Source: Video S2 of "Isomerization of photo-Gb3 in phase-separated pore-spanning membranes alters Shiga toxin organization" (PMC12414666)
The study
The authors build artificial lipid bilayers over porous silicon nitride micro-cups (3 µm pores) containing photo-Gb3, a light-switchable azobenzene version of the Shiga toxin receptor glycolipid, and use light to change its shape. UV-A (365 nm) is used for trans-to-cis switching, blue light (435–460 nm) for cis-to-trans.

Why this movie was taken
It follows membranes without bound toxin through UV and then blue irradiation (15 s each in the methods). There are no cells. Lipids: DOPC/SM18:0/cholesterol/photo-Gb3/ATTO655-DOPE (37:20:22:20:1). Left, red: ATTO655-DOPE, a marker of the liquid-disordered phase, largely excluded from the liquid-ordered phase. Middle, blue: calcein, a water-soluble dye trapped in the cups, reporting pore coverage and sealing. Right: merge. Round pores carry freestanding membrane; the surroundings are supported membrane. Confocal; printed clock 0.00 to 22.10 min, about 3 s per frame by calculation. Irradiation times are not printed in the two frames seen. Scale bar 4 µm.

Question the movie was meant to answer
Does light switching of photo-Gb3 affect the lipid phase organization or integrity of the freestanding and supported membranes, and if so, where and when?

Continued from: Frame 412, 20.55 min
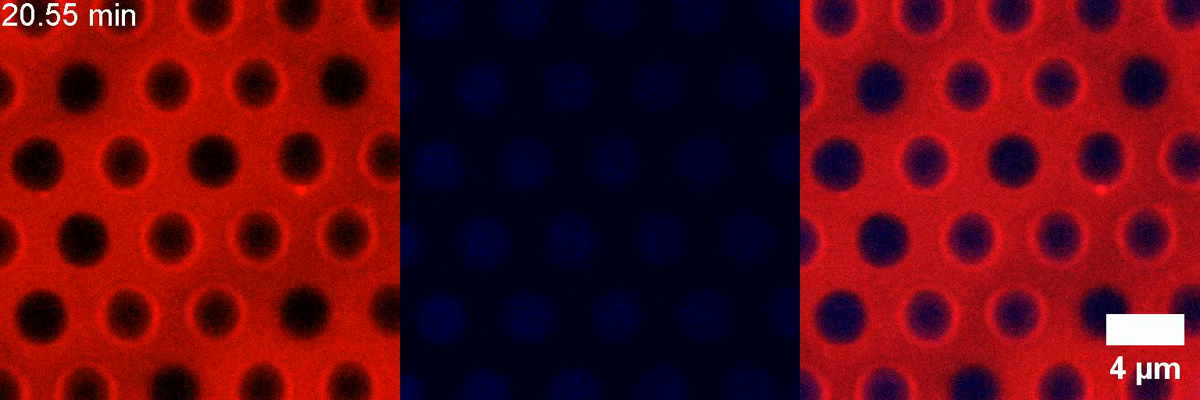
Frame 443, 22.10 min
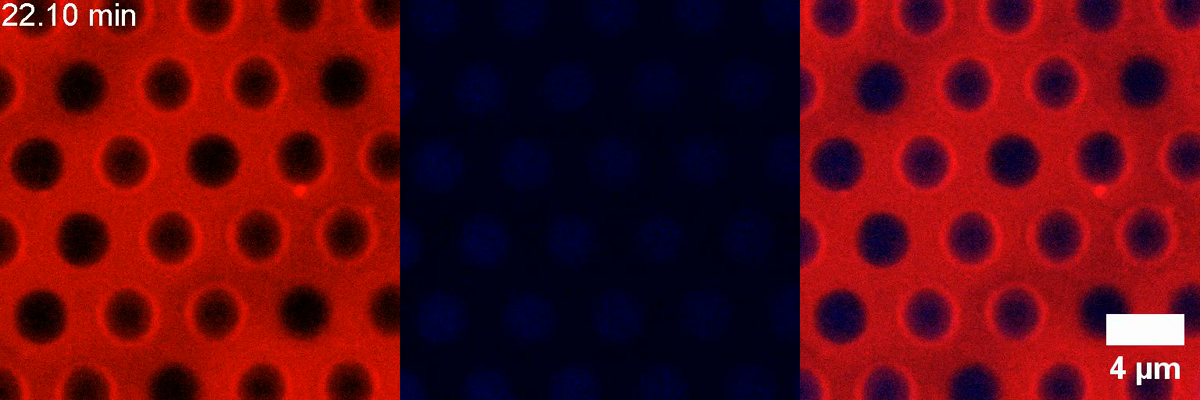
The membrane ends the recording without further visible change. Ten minutes after the probable blue pulse, the strongly depleted pores are smooth, the supported bilayer stays Ld-rich, and no domain forms in either. The one pore that brightened at 12.10 min remains so, and the speck at its edge is still in place.

Across the movie, the freestanding membranes respond to both pulses. UV is followed within about 10-30 s by a burst of small Ld domains, mostly gone within three minutes, and by weaker fluctuations that last in several pores until the blue pulse. Blue light ends these within one frame and deepens the depletion of ATTO655-DOPE there. The supported bilayer shows no counterpart, probably because substrate friction and its Ld-rich composition suppress or hide one. Photo-Gb3 disturbing Lo packing in cis and restoring it in trans is the likely cause, and the companion movie apparently lacking photo-Gb3 shows no domains after either pulse.

Calcein is faint but still outlines the cups, with none dropping out alone, so neither pulse visibly ruptured a pore membrane.

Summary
A fluid bilayer spans calcein-filled cups. ATTO655-DOPE marks the Ld phase, so its depletion over pores suggests Lo enrichment, although substrate optics may exaggerate this. The partition was nearly steady from 0.00 to 2.10 min, with only faint, brief Ld-like specks in the most depleted pores. The first pulse, probably UV, was marked at 2.05 min. From about 2.25 min ATTO655-rich patches mottled the pores, then sharpened into mobile spots in 11 of 16 whole pores. Some merged and reached the pore edge, and most were gone by 4.90 min. Weaker, short-lived patches persisted in several pores until 12.05 min. Probably bent cis photo-Gb3 loosened Lo packing and Ld domains nucleated, then merged into Ld-rich surroundings or redissolved.

The second pulse, probably blue, was marked at 12.10 min. In that frame the remaining patches vanished, and the pores that had fluctuated most became darker in ATTO655-DOPE; they stayed smooth to 22.10 min. One other strongly depleted pore brightened in the same frame, gradually gained a ring, and never recovered. Calcein faded gradually, stepped down by about 4% at the first marker and by just over half at the second in all cups together, and remained confined to the cups, most likely through bleaching.

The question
Yes for phase organization of the freestanding membranes, no visible effect on integrity. After UV, Ld domains appear within about 10-30 s and coarsen within minutes, and milder fluctuations continue in several pores. Blue light ends them within one frame, so the response is at least partly reversible. Cis and trans azobenzene-ceramides act alike on Lo domains in supported bilayers (PMC6386522). The supported bilayer here shows no resolvable response, though friction or small domain size could hide one. The companion movie apparently lacking photo-Gb3 shows no domains after either marker but has the same kind of shared calcein drop, so the domains point to photo-Gb3 and the calcein loss to light. No cup empties by 22.10 min, but faint calcein limits detection of slow leaks. Pulse wavelengths and isomer state are inferred.

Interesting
1. Pores fall into two clearly separate classes, strongly depleted or less depleted with an edge ring. Freestanding patches may settle into different Lo/Ld balances, or differ in geometry. The classes are clear, their cause uncertain. An added Lo marker and z-stacks would separate composition from shape.

2. One pore left the strongly depleted class exactly at the blue pulse. Ld lipid may have entered it, or its membrane shape may have changed; an attached speck lies beside it, and a similar speck at another pore vanished exactly at the UV pulse. Confidence is high in both events and their timing, low in their cause. Counting such events across many pores, with and without light or photo-Gb3, would test this.

3. Edge rings of the less depleted pores strengthen steadily, from about 5% to 15% above the nearby supported membrane, without a clear step at either pulse, while strongly depleted pores gain none. Slow accumulation of Ld lipid or a slow change in membrane shape could do this; focus drift acting on sloped membrane is not excluded. Confidence is good in the trend and low in the cause. Focus-locked z-stacks with Lo and Ld markers and an unirradiated control would distinguish these.

